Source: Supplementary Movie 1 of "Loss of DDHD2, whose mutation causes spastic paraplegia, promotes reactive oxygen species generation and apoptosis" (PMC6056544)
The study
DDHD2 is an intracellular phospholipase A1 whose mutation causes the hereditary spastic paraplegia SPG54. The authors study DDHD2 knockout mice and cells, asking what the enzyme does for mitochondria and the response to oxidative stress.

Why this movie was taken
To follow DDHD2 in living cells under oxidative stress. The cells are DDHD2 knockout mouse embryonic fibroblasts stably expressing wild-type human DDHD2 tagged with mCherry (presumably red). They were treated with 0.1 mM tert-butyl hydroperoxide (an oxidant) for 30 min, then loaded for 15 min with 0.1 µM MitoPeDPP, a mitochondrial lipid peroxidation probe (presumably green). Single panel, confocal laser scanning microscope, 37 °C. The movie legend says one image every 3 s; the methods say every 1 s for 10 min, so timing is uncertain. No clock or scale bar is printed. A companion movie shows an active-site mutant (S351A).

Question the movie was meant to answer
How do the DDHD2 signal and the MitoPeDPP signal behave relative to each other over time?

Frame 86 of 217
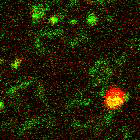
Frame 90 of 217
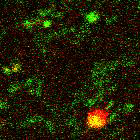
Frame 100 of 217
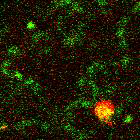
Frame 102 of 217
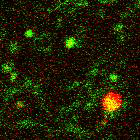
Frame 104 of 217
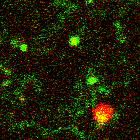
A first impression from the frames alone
The large DDHD2/peroxide body seems rotationally locked: its MitoPeDPP-rich half faces nearly the same side through reversals and focus excursions. Seen: the DDHD2-rich cap stays on one side (within a modest tilt) at frames 86-118, 173-183, 192 and 217. The body meanwhile travels several diameters, reverses, blurs and returns, and the peroxide-rich part both leads and trails. A freely carried sphere of this size should tumble in minutes of stop-and-go transport. Inference: the body is held at two or more points, attached to an oriented mitochondrial or cytoskeletal scaffold, or its domains are set by a fixed contact site. A channel offset is the main rival. Against it, the first large body (frames 38-56) carries MitoPeDPP mostly on the other side, and smaller double-positive bodies reverse orientation. Continuity through the blurred intervals is assumed.

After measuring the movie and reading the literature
One two-part body rocks but is not locked
One cell body about 1.5 micrometres wide, with an enzyme all over and an oxidised-lipid dye toward one side, kept the dye on roughly the same side in 50 of 51 readable frames while shuttling, but it rocked by about 40 degrees, swung about 100 degrees as it came into view, and moved about as ordinary slow rotation would allow.

What cannot be tested comes first: the movie has no microtubule label, no depth information and no bead calibration, so what holds or turns this body is inference. The claim concerns one body; the other large body does not share it.

The large DDHD2 body in the second half of the movie really is two-part. mCherry fills the disc and MitoPeDPP occupies an off-centre portion. From frame 86 on, a reliable angle exists in 51 of 132 frames, and the lobe lies within 90 degrees of its mean, lower left, in 50 of those 51. Keeping dim frames makes it 54 of 60.

The obvious artefact is excluded. Other double-coloured spots on the same path show a small offset in the opposite direction (99 fits), and the offset does not grow with speed. The first large body swings its green side from upper right to the left, so the measurement can see rotation.

'Locked' does not hold. The lobe rocks by about 40 degrees either way, and around the chosen first frame it swings from about -28 to -126 degrees, although the earliest of those frames are partly out of focus. Through most blurred intervals no angle can be read, so a flip there is possible.

The expectation of tumbling is also not established. Fig. 7b panels 3 s apart match movie frames three apart, so frames are 1 s apart, as the Methods say, and the stretch lasts about two minutes. A body this size would turn about 20 degrees in 100 s at an assumed 1 Pa s, but about 63 degrees at 0.1 Pa s. The estimated step of 12 degrees per frame is no smaller than that published for phagosomes. Free rotation at that step matches the alignment with P 0.07, or 0.14 with the entry swing.

Some evidence points to soft restraint. The angular difference levels off near 40 degrees, which free rotation matches in 4.7% of simulations, or 14.5% with the entry swing included. The lobe is never broadside in 36 moving frames, but following of heading is weak (P 0.055), and the track direction depends on the method.

The second movie has no comparable body. Text passages, Fig. 7, legends and Supplementary Fig. 6 say nothing of orientation. Slow and motor-linked rotation of carried organelles is published. This is a real, ordinary polarity with slow, possibly restrained rocking; a rigid scaffold is not supported.

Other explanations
1. Soft tether to one microtubule or bundle, with the lobe along the track (about 22%). For: levelling-off (P 0.047 at best-fit step); broadside in 0 of 36 moving frames; step axis 43/-137 deg against lobe -117. Against: alignment with heading barely beats shuffling (0.45 against 0.34, P 0.055); whole-trajectory axis is 18 deg, a poorer match; P rises to 0.145 with the entry swing; one body.
2. Rigid multi-point scaffold, as proposed (about 3%). Against: roughly 100 deg entry swing and 40-50 deg rocking.
3. Misregistration or scan delay (under 2%). Against: 99 local spots offset oppositely; no velocity dependence.
4. Different bodies across blurred intervals (about 3%). Four independent visits would agree this well in P 0.005; visits are close in time, so this test favours sameness rather than a lock.
Two touching bodies versus one with domains cannot be told apart (red saturates and fills the disc), and this does not change the orientation result.

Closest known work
Nearest: PMC9512794 (opened by passage). Two-colour 1 um particles report phagosome orientation during transport; mean in-plane turn 6.9 deg per 2 s; microtubule-dependent rotation between runs. Same: two-colour orientation of a micron-sized carried body. Differs: engineered particles in macrophages.
PMC11304332 (opened by passage): endosome angular steps in pauses and runs; suggests tug-of-war holds rotational tension. Differs: gold rods.
PMC4752818 (opened by passage): dynein clusters on late phagosomes, proposed to favour motion on one microtubule; orientation not followed in passages read.
PMC5638882 (abstract only): gold-nanorod cargo rotation.
Left as new: only that one DDHD2/MitoPeDPP-positive body in an oxidant-treated fibroblast shows such persistent, rocking polarity.

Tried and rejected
Channel offset: rejected. Scan delay: no velocity slope. Lobe following heading: not established, P 0.055. Free-rotation null: not clearly rejected by R (P 0.07-0.14) or by levelling-off (P 0.047-0.145 at the fitted step). Green angles in blurred intervals are unusable. Trajectory axis differs between methods (18 and 43 deg). Movie 2: no comparable body. An earlier wording, 'never flips', was dropped because of frame 128 and the unreadable intervals.

